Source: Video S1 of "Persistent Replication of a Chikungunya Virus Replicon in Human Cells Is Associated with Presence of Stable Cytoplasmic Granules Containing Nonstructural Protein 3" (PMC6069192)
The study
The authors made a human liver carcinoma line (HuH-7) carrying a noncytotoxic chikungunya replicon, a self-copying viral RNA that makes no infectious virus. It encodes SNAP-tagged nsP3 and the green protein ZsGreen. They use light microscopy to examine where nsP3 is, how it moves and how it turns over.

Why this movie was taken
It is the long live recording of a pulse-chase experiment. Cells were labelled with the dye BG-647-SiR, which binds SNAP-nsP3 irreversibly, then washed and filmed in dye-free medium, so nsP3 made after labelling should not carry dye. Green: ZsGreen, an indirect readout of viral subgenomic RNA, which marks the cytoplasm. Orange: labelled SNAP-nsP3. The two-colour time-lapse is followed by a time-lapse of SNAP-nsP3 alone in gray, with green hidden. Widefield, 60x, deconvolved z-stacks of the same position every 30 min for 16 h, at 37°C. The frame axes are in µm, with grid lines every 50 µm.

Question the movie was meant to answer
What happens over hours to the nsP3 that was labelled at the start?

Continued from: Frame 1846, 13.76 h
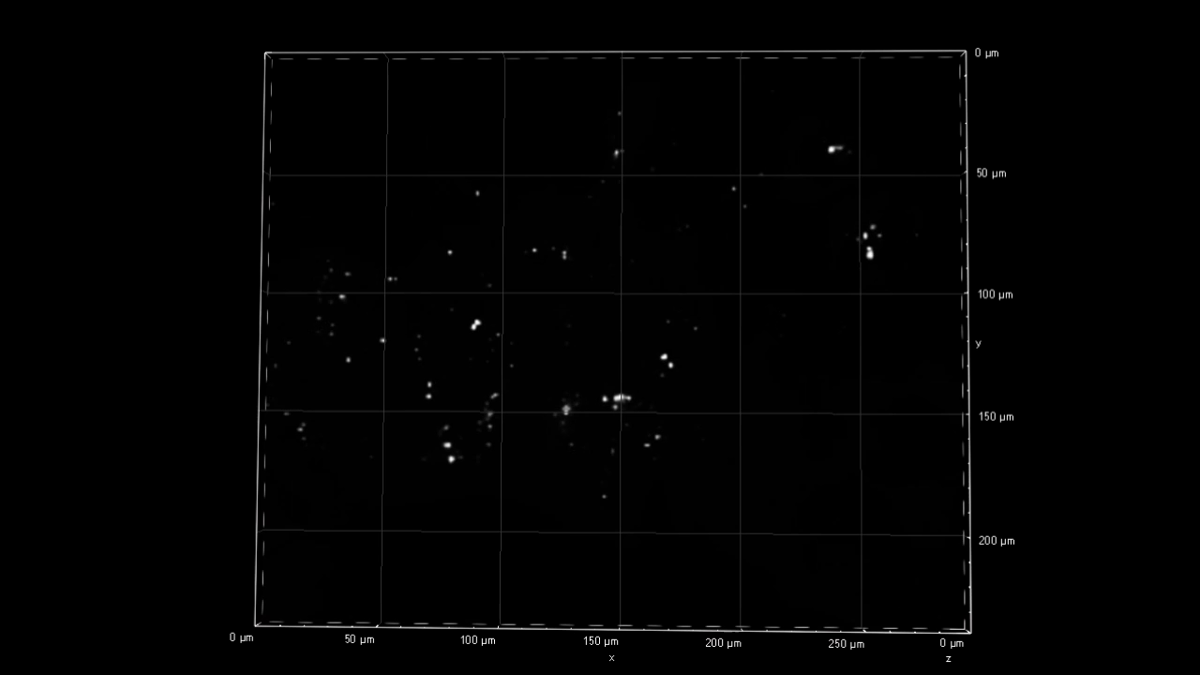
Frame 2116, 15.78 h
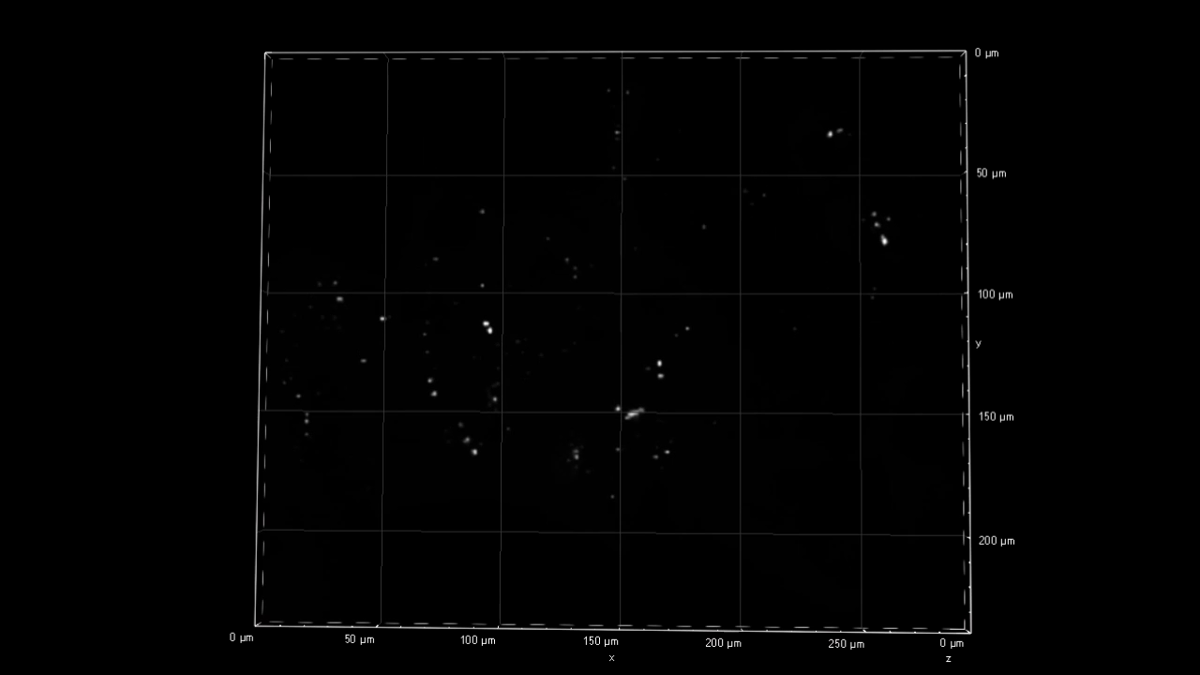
Late in the chase, a small fraction of the old nsP3 still persists in discrete granules, and they do not lose it equally. Over about 4.5 h more, the clusters in the two brightest ZsGreen cells lose nearly half their label and scattered isolated bodies dim, while one touching pair hardly fades at all. All share the same illumination, so bleaching can explain little of the loss; slow degradation or exchange with dark, newer nsP3, differing between granules, remains the best explanation. No diffuse rise is visible.

Proximity still does not make these assemblies fuse. The two large granules that had swung together stay about 4-5 µm apart throughout, and the touching pair resolves more clearly into two bodies. The packed row tilts as a small granule beneath it lines up with it; fusion is possible, but reorientation may be enough.

Granules are also carried in groups. One cluster moves almost 20 µm as it thins, while the adjacent row stays nearly still until shifting at the end. Such collective, local movement fits migration or internal rearrangement of that cell better than independent transport of each granule.

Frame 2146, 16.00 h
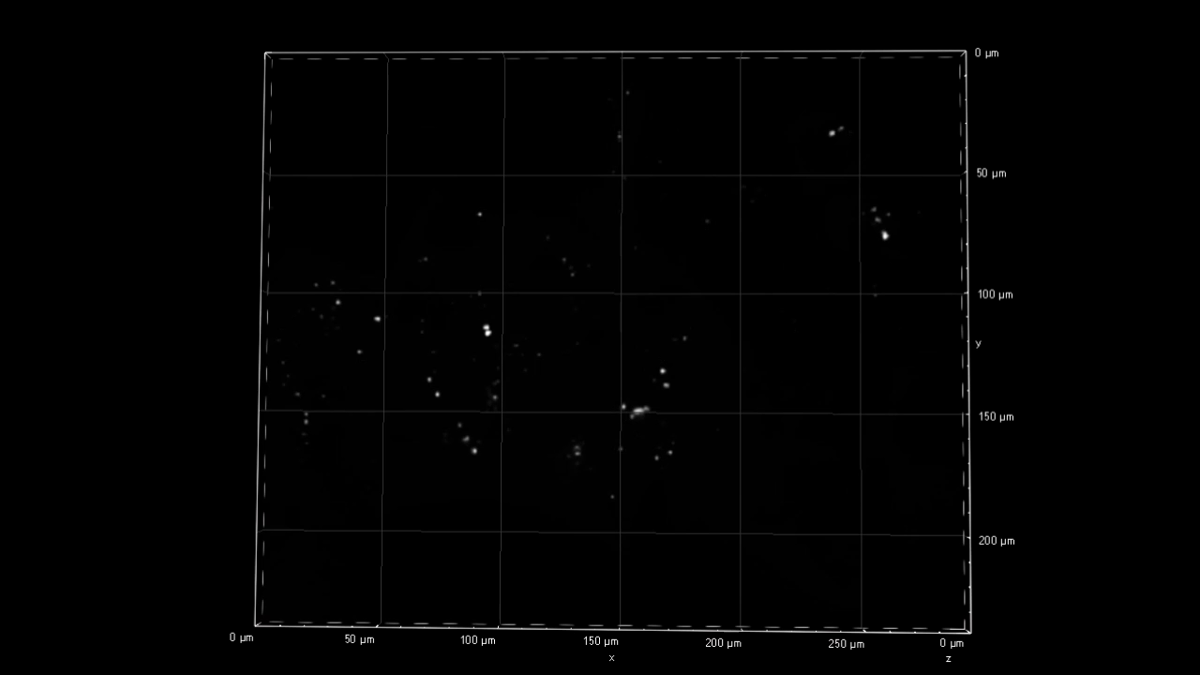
The remaining old nsP3 stays in discrete granules at the end of the chase, and this interval, probably one 30 min acquisition, mainly repositions them. The row above the triple nucleus now shows a rounded central body with smaller bodies at its ends. The fusion I suggested there is therefore less likely for at least some of its members, which were probably packed or overlapping.

The touching pair pivots and draws slightly closer but keeps two lobes, while two other pairs move about a micrometre further apart. One of these also shifts a few micrometres as a unit, consistent with shared cytoplasmic movement plus small independent motions.

A few isolated granules dim while other specks become clearer, so focus probably contributes and one step cannot measure loss. Across the whole chase, most labelled nsP3 disappears without a visible diffuse rise. A long-lived minority remains in granules, best explained by slow turnover and limited exchange with newer, dark nsP3.

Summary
The replicon is translated into nsP1 to nsP4, while its subgenomic RNA yields ZsGreen. The dye marks one cohort of nsP3; newer nsP3 is dark. At the start, that cohort sits in cytoplasmic granules, large and clustered beside nuclei in many ZsGreen-positive cells, including the brightest, and small and scattered in low-ZsGreen cells (0.00 and 8.06 h). The early rotations add no chase time.

By the movie's own clock, low-ZsGreen cells lose label from the first hour and are nearly empty by 4-5 h (label 3.13 h). Perinuclear clusters elsewhere thin slowly, and a few remain at 15.5 h (label 7.98 h). The nsP3-only replay, starting near label 8.06 h, repeats this decline and ends with a sparse minority of granules (16.00 h). These move with their cells, crowd and separate. ZsGreen holds steady in most cells, so reporter level does not follow the loss of old nsP3. One cell rounds up in the first acquisition, stays round for about 10 h, trades its granules for a haze that fades, and breaks up by about 11 h without visible daughters, probably through death or detachment.

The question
Most nsP3 labelled at the start disappears from view over hours, while a minority stays in discrete, mobile granules for about 16 h. The movie answers this clearly for overall fate: compare 0.00, 3.13 and 7.98 h, or 8.06, 10.18 and 16.00 h in the replay. The surviving granules must contain old molecules, since newer nsP3 carries no dye.

It answers only partly how label is lost. Bleaching cannot be the main cause: under one illumination some cells empty in hours, and late in the chase one touching pair of granules keeps its label while clusters elsewhere lose about half. The weak haze between granules falls rather than rises, except in the rounded cell, so degradation is favoured; exchange into a dim pool and focus remain possible. Loss of label does not show that granules dissolved. In a related replicon in the same cell line, new nsP3 accumulated in granules that already held old nsP3 (PMC5515888). Retained label does not show active replication.

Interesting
1. Low-ZsGreen cells empty within hours, whereas the brightest ZsGreen cells still hold granules at 16.00 h. Granules of similar starting brightness also fade faster in low-ZsGreen cells, so display threshold is not the whole answer. Replicon activity, or a different kind of granule, may set nsP3 turnover. I am fairly sure of the difference but not its cause. Fit each granule's fractional loss against its starting intensity and ZsGreen in unsaturated data, with a bleaching control, a second label for new nsP3, and a proteasome or autophagy inhibitor.

2. Neighbouring granules stay 4-5 µm apart for hours, touching ones often separate again, and one such pair barely loses label between about 11 and 15.5 h. They may be gel-like or membrane-tethered rather than freely coalescing, freely exchanging droplets. My confidence is low, since widefield cannot resolve contacts. Test with fast super-resolution imaging, photobleaching within single granules, and membrane and G3BP markers.

3. The rounded cell goes from distinct granules to a haze that fills its former nuclear space and lasts for hours, while its ZsGreen stays high until the cell breaks up. Its granules may disperse before the cell dies. My confidence is low, as a thick cell defocuses them. Image rounding cells confocally with DNA, caspase and viability markers.

